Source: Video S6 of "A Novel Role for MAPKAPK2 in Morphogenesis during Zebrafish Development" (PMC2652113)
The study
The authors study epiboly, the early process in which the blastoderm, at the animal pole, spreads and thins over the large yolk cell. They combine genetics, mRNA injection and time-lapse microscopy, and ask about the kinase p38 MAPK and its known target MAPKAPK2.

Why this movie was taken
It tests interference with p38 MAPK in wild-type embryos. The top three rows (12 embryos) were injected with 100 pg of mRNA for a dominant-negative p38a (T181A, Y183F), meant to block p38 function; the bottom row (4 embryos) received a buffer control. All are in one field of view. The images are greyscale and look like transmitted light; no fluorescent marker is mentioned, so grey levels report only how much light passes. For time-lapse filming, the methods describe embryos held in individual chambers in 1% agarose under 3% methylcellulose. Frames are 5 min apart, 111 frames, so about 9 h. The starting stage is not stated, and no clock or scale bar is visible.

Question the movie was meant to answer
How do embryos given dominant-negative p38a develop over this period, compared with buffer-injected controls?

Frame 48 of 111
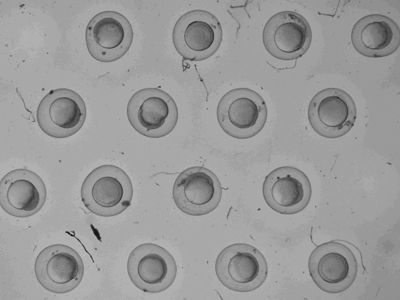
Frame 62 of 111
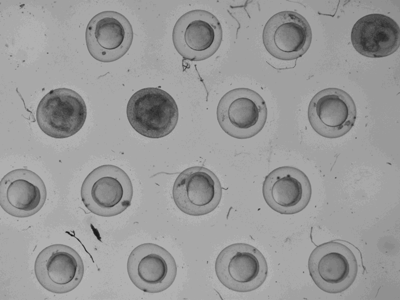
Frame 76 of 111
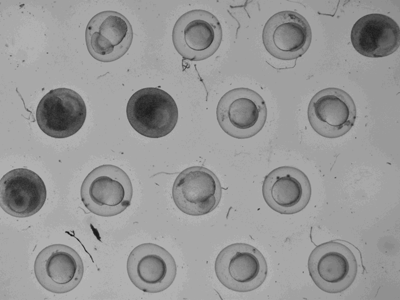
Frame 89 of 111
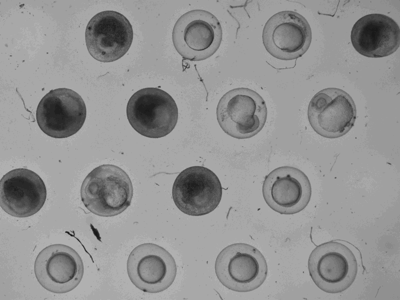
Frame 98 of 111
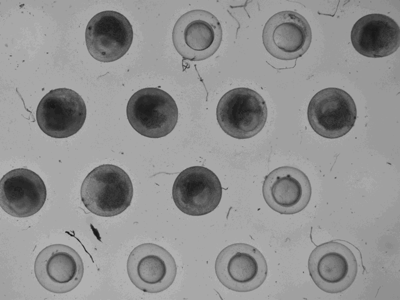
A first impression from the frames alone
Early collapses are irregular and multi-lobed; later ones form a smooth two-lobed waist. Frames: the first four embryos to fail buckle with uneven notches or several yolk lobes (second of row 2 at 51, first of row 2 at 51-54, first of row 3 at 63). The later five mostly form a dumbbell with one waist (third of row 3 at 67, first of row 1 at 70-73, second of row 3 at 76-85, row 2 fourth at 79-85, row 2 third at 85-89). The notes treat these as one event differing only in time. Inference: a ring that tightens before it is continuous or evenly loaded would buckle locally, while a later ring would close as a purse string. View angle and only nine embryos limit this.

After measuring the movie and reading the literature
Earlier embryo collapses tend to begin lopsided
When zebrafish embryos injected with a p38 blocker pinch and burst, the four earliest of nine began more lopsided than the other five, but all nine pass through much the same two-part shape, and nine embryos are too few to say whether timing matters.

The tests that would settle this cannot be run here: blinded scoring, many more embryos, one mounting angle, and actin or myosin imaging. What follows is a trend in nine embryos, grouped by a reader who had already seen their shapes.

Zebrafish embryos given dominant-negative p38a pinch at the blastoderm margin and burst: 9 of 12 injected, 0 of 4 controls. The claim was that the first four collapses are irregular and multi-lobed and the later five form a smooth waist.

Part of this holds. I split each outline into a two-lobe and a three-lobe or one-sided component. Over four frames after onset the one-sided share is 0.49-0.56 in 4 of 4 early embryos and 0.18-0.37 in 5 of 5 later ones (rho -0.73, p 0.036). Six non-collapsing embryos stay near round. Global brightness jumps also occur in controls and do not explain it.

Several measurements go against a clean division. Only 1 of 4 early embryos clearly has several yolk lobes (row 2 second); the other three soon become two-lobed. Two of five later embryos also start one-sided. Row 3 third begins at about the same time as row 3 first; my automatic onset for it was late, and correcting it by hand brings rho to about -0.65, probably no longer significant. Over the whole event the groups touch at 0.37, and three later embryos become more lopsided as they proceed. Motion before onset does not predict lopsidedness.

The simplest reading is one process with a variable start. Five of nine embryos begin with a one-sided bulge or notch, and all nine pass through a two-part shape. The paper's bbp mutant also starts unevenly: a notch then a tilted waist in S1, a one-sided bulge in S3, and nuclei gathering to one side in S2. The text says nuclei withdraw from the site of a strong shimmy as constriction begins. An uneven start is therefore not special to early DNp38a failures. The bbp actin band is reported as normal at 50% epiboly, which does not favour an incomplete ring, but neither ring nor dose per embryo is visible here, so the cause is untested.

The paper reports the constriction and shows even and lopsided examples (Figs 2, 3, 7). I found no comparison of shape with onset there, or in the passages read on nrz and rab5ab. What is left as new is a weak link between onset and initial shape.

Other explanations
1. Reader's model, patchy early ring versus later purse string (about 10%). For: F3 share higher in 4 of 4 early than 5 of 5 later embryos. Against: 2 of 5 later embryos also start one-sided; bbp starts one-sided although its actin band at 50% epiboly is reported as formed normally. Untested: no actin or myosin is visible here, and that stain is of bbp, not DNp38a.

2. Chance plus post hoc grouping (about 20%). For: n=9, unblinded, significance probably lost after correcting one onset, whole-event values touch. Against: stable over five window lengths (with the uncorrected onset).

3. View angle as main cause (about 15%). For: 2D outlines, mixed mounting, rotation during collapse. Against: both groups include side-like views (r1c4 early; r1c1, r3c3 late) and oblique or axial ones; this was judged by eye, not measured.

4. Lighting or splicing artefact: rejected. Global jumps at 9/10, 33/34, 57/58, 81/82 and 105/106 occur in controls too; shape changes are continuous.

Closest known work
Nearest, opened: PMC2652113 (source). Same constriction and burst, with uneven starts visible in bbp. Left as new: only the possible link between onset time and initial shape among nine DNp38a embryos.
PMC4632309 (opened, passages): nrz silencing raises yolk syncytial layer calcium and causes premature actin-myosin ring contraction; different gene, no shape-versus-timing comparison in passages read.
PMC8585776 (opened, passages): high-dose rab5ab yolk morphants stop at 50% epiboly, constrict ahead of the margin and burst; different cause, no shape-versus-onset comparison in passages read.
PMC12912265, PMC8248263, PMC12132318 (not opened; abstract openings only): yolk-cell actin and epiboly; no such relation in the openings.

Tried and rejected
Gradient watershed and dark-threshold fill lost blastoderm or leaked into debris and yolk; their notch counts were dropped, so notch number, the reader's own proposed measure, was not reliably scored by machine. The polar path was kept; it misses part of the blastoderm in some frames (r1c4 54-55, r2c4 84-88). Burst detection from perivitelline grey level fires when a swollen embryo enters the ring, so burst frames were read by eye. Automatic onset for r3c3 was judged wrong after the test; the corrected correlations are by hand. Epiboly percentage at onset was not scored because most embryos are oblique. Pre-onset and peak motion gave no correlation with lopsidedness. In S1 the outline segmentation flickers before onset (F3 1-9%), so only its visible shapes are relied on.

